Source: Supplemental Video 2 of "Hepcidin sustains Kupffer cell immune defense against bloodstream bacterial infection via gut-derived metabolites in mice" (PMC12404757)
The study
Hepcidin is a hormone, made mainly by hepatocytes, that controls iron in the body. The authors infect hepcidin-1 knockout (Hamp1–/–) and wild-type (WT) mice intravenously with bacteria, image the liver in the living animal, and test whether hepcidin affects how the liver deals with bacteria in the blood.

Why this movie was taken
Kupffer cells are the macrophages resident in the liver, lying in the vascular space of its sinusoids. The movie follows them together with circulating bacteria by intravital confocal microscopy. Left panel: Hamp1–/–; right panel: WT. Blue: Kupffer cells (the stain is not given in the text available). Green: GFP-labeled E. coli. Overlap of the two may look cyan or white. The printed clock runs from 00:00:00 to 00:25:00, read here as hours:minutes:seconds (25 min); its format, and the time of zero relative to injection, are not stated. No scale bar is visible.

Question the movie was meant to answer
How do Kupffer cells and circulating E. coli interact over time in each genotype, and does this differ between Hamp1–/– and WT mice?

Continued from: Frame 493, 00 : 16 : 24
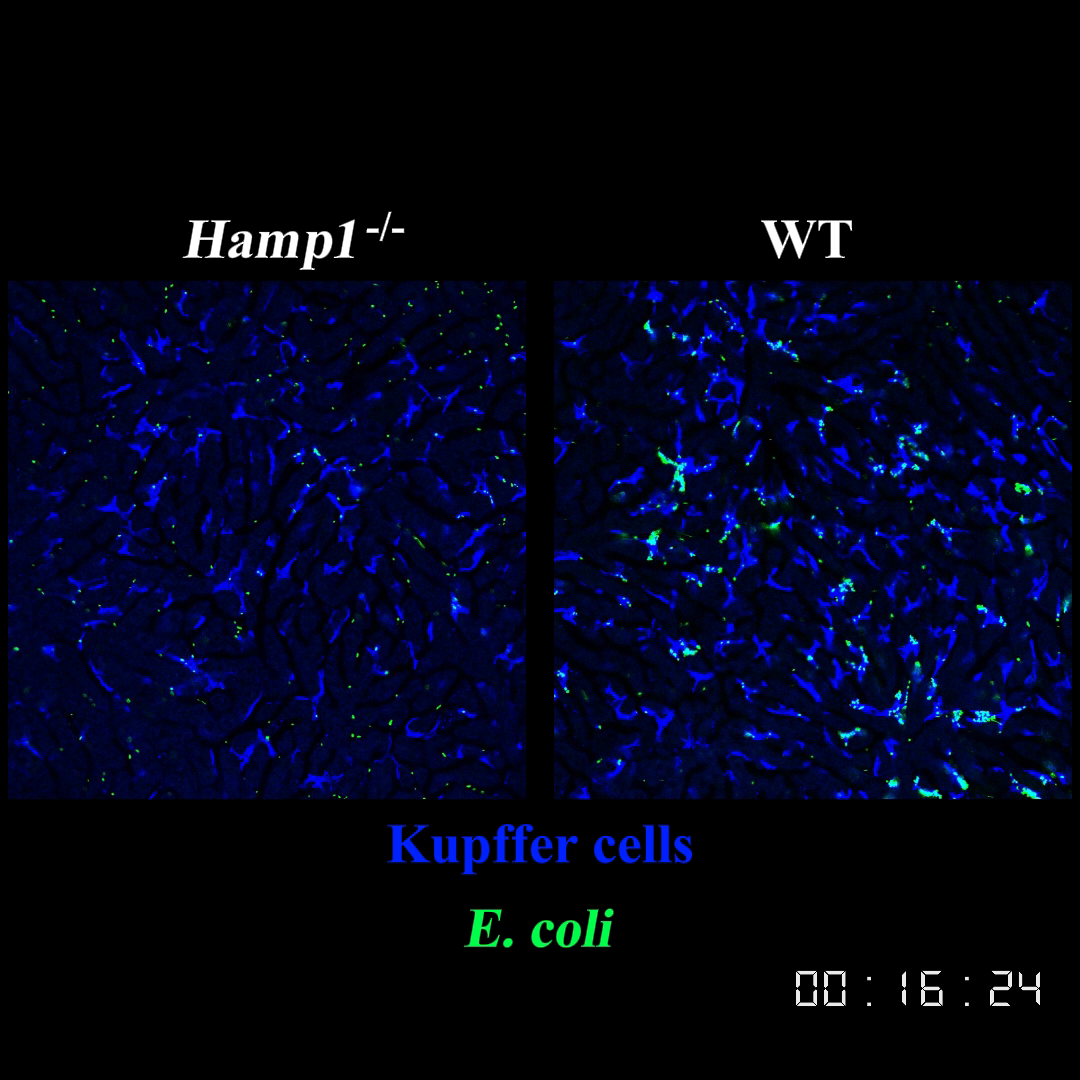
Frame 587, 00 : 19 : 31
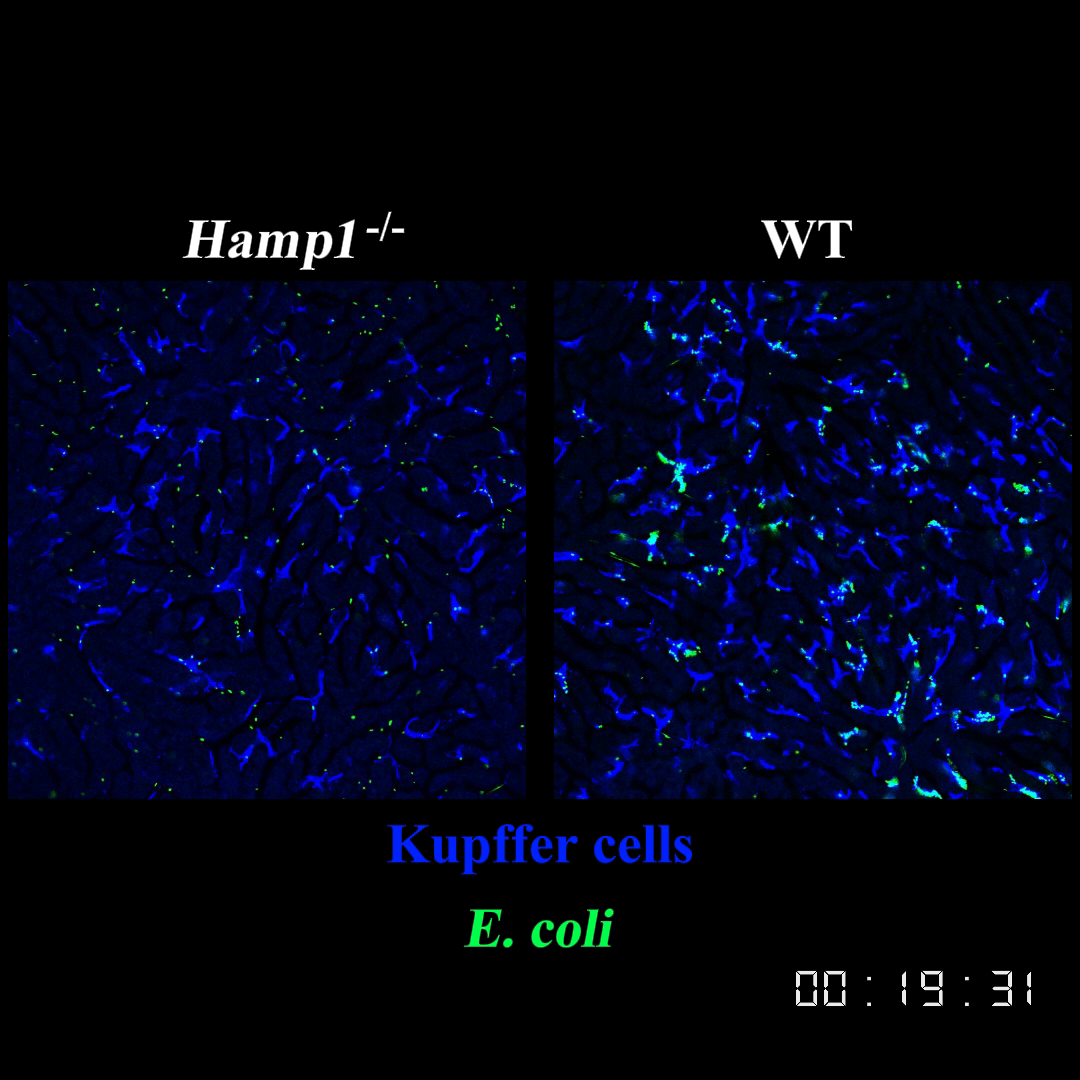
WT Kupffer cells keep their plateau: the heavily lined branched cell and the other large clusters hold the same places and outlines for another three minutes, with no general loss of GFP. Lightly loaded Kupffer cells continue to gain single spots. Blood still delivers E. coli past them, as streaks cross the upper centre at 17:27 and 18:00 and run along the left-hand sinusoids at 19:31. Two curved streaks near the centre, one over a Kupffer cell at 17:27 and one beside it about half a minute later, each last a single scan and follow different paths. They are separate passages, and the first shows that bacteria can pass across a macrophage, at least in projection, without staying.

In Hamp1–/–, single bacteria remain common and the macrophages still build no large clusters. Small groups near the upper right edge and below the centre, mostly off visible Kupffer cells, hold nearly the same sites scan after scan. They are therefore lodged; replacement by new arrivals along the same route is unlikely. They may be wedged in narrow sinusoids or held by endothelium or unlabelled cells, which the movie cannot separate. Loose bacteria still move past elsewhere, so the knockout both circulates and retains bacteria, mostly away from its Kupffer cells.

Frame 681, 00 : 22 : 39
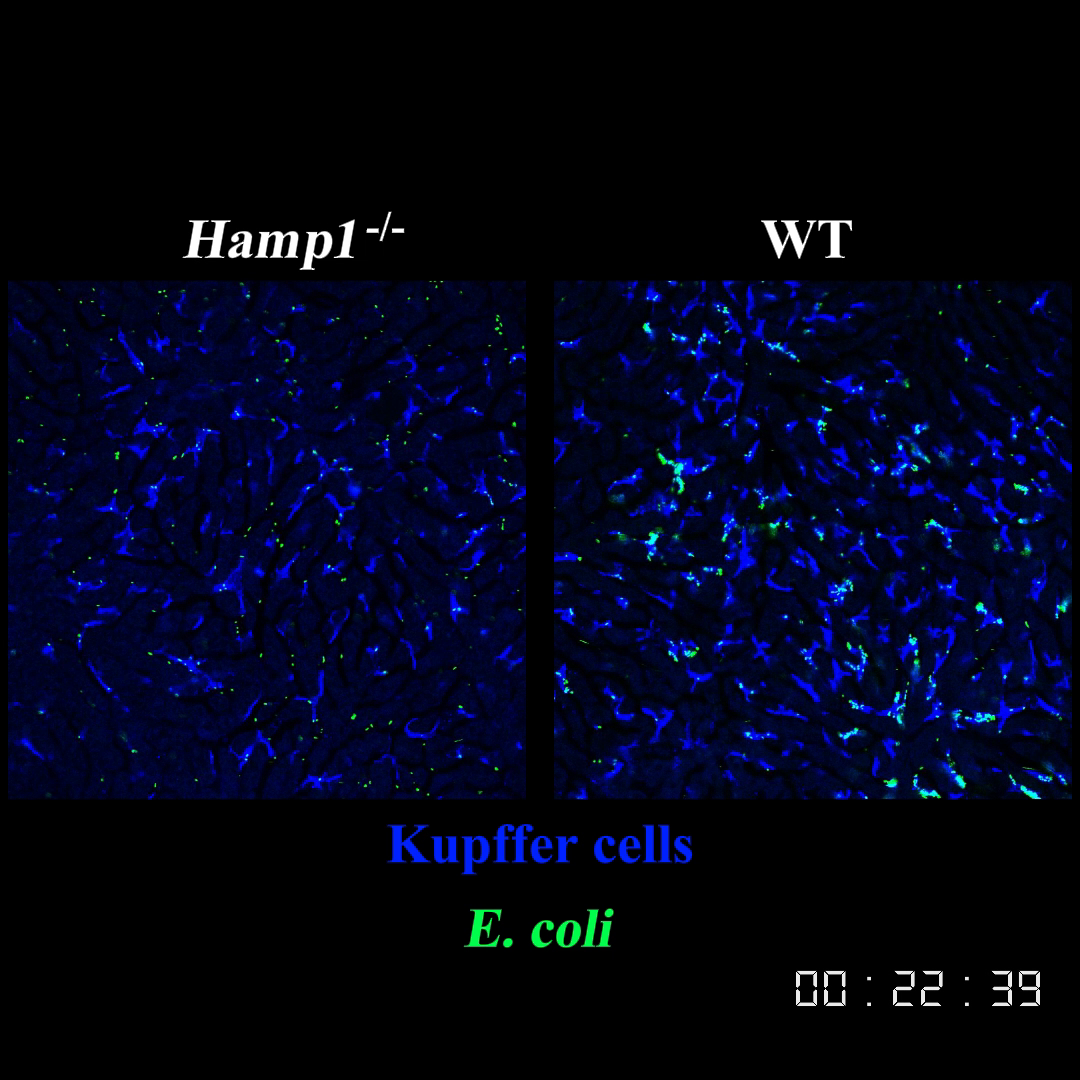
WT Kupffer cells keep hold of their bacteria for another three minutes without visibly enlarging the main clusters, while more of their lightly loaded neighbours acquire single spots. The catch is spreading over more of the macrophage network rather than piling up. The heavily lined branched cell and its loaded neighbours keep their places and GFP. E. coli streaks pass the upper centre and left-hand sinusoids at 20:03, the left again at 21:03 and the upper left at 22:07, so perfusion continues and blood still carries some bacteria. Fewer loose bacteria now change place in each scan than early on, so the continuing capture is probably limited by few encounters, with filled sites on the loaded cells perhaps contributing.

In Hamp1–/–, single bacteria remain plentiful and redistribute through the central sinusoids, some as short streaks around 21:03 and 21:36, while small groups on macrophages last without growing much. The group off Kupffer cells near the upper right edge persists. The row below the centre loses a bacterium or two early in the interval, then keeps its remaining members on the same sites to 22:39. Lodging outside macrophages can therefore last for minutes, yet it spreads bacteria singly or in small groups, unlike the dense loading of WT Kupffer cells.

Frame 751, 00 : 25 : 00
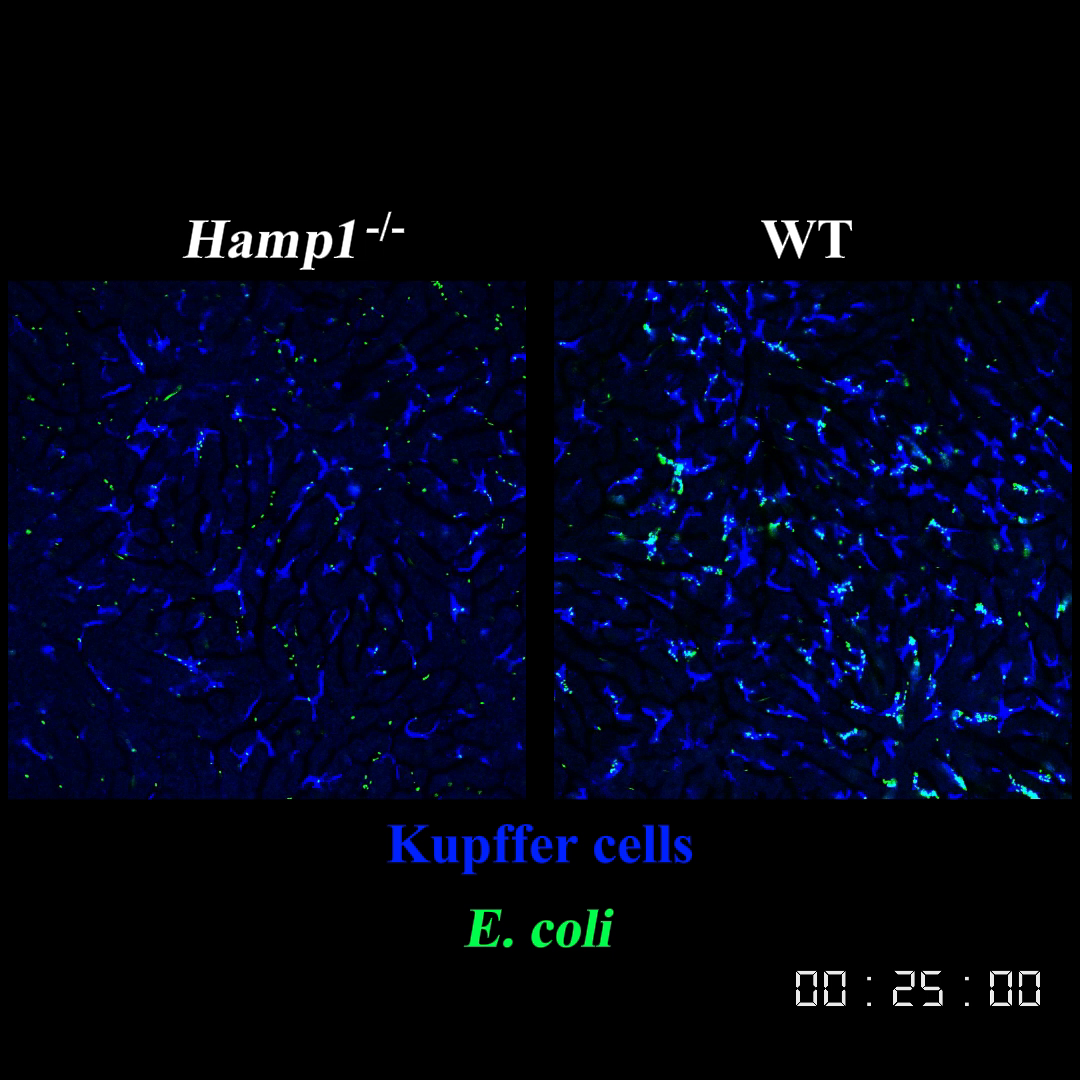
The two livers end the movie in different states: WT Kupffer cells hold a large, stable catch, while in Hamp1–/– most visible bacteria remain outside their macrophages. The main WT clusters keep their places without clear growth. The heavily lined branched cell looks slightly less filled along its lower arm by 25:00, which could be early loss of bacteria or GFP but is as easily a focus change. Streaks right of centre at 23:03 and near the right edge at 24:36 show that blood still carries some prey.

In Hamp1–/–, streaks at 23:03, 23:27, 24:15 and 25:00 confirm flow through several sinusoids. A small group at the top edge grows from 24:15, and the row below the centre still holds its sites while loose bacteria shift in the sinusoid beside it, so bacteria can lodge without macrophage capture. About half of the knockout's held bacteria lie well clear of Kupffer cells, against fewer than one in ten in WT. For the same area of stained macrophage, WT carries about four to five times the bacterial signal, so sparser cells alone do not explain the gap. Across 25 minutes, loss of hepcidin goes with poor arrest or retention on Kupffer cells. Altered receptors, flow or iron-related changes could underlie it; one field per genotype cannot separate these or show killing.

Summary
Kupffer cells stay in place in the sinusoids and filter E. coli that blood brings to them. From other work, bacteria must be arrested against flow before engulfment and killing, and Gram-negative capture depends largely on complement C3 (PMC13722319). At 00:00 both livers contained bacteria, but more already overlapped Kupffer cells in WT. WT macrophages then loaded quickly, mostly within the first minute, and carried large clusters by 04:15. Total signal reached a near-plateau by about 10:00, and most large clusters held their places to 25:00. After that, new catches appeared mainly as single spots on lightly loaded cells, so the load spread while the clusters stopped growing. Streaks still passed, so flow continued and blood was not fully cleared, although loose moving bacteria became fewer. Fewer encounters or filled binding sites could explain the plateau.

In Hamp1–/–, visible bacteria doubled within about two minutes and stayed common to the end, mostly outside Kupffer cells. At first nearly all changed place between scans; by about 10:00 more than a third of those off Kupffer cells held one site for nearly a minute, some for many minutes. Some Kupffer cells kept a few bacteria, but none built clusters like those in WT. GFP persisted in both livers, so the movie shows capture and retention but neither killing nor confirmed engulfment.

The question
WT Kupffer cells catch E. coli early, concentrate them and keep them; Hamp1–/– Kupffer cells hold only a few, leaving most visible bacteria outside macrophages. The movie answers clearly that these two fields differ, and only partly whether hepcidin loss is responsible and how. The frames at 00:00 and 04:15 show WT loading, while 13:15, 19:31 and 25:00 show that the knockout does not catch up. Streaks in the knockout, such as at 13:15 and 25:00, argue against generally stalled flow. Stained Kupffer cells cover about half as much of the knockout field, but WT also carries four to five times more bacterial signal for the same stained area. The study's E. coli-only movie shows a different WT field that also builds large groups within minutes; its knockout panel appears to be this same recording, so the knockout still rests on one field. Injection timing is unknown, and iron, receptors and killing were not visible.

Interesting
First, WT Kupffer cells load unevenly: about two dozen become heavily loaded within the first few minutes and hardly increase in number, while others gain only single spots later and some stay empty through 25:00. This could reflect local flow, position along the portal-to-central axis, or differing receptor levels. In other WT mice the share of Kupffer cells taking up E. coli rose with dose (PMC10104906), so many empty cells may simply have met few bacteria. I am confident of the pattern, not the cause. Zonal markers, flow tracers and receptor staining in the same field would test it.

Second, Hamp1–/– bacteria lodge away from visible Kupffer cells, as in the group near the upper right edge and the row below the centre, which keep their sites for minutes. About half of the held bacteria in the knockout lie well clear of Kupffer cells, against fewer than one in ten in WT. They might be wedged in narrow sinusoids or attached to endothelium, neutrophils or unlabelled macrophages; in other WT mice, E. coli was arrested almost exclusively by Kupffer cells (PMC10104906). I am confident that they lodge, not of what holds them. Endothelial, neutrophil and second macrophage labels would help.

Third, knockout Kupffer cells look sparser and thinner from 00:00, so reduced capturing surface might contribute, though it does not account for the lower load per stained area. Confidence is low because stain, depth and field may differ; in the study's S. aureus movie the two genotypes differ less in stained area. Counting cells and measuring their volume across several mice, then comparing bacteria caught per cell, would separate fewer cells from weaker cells.

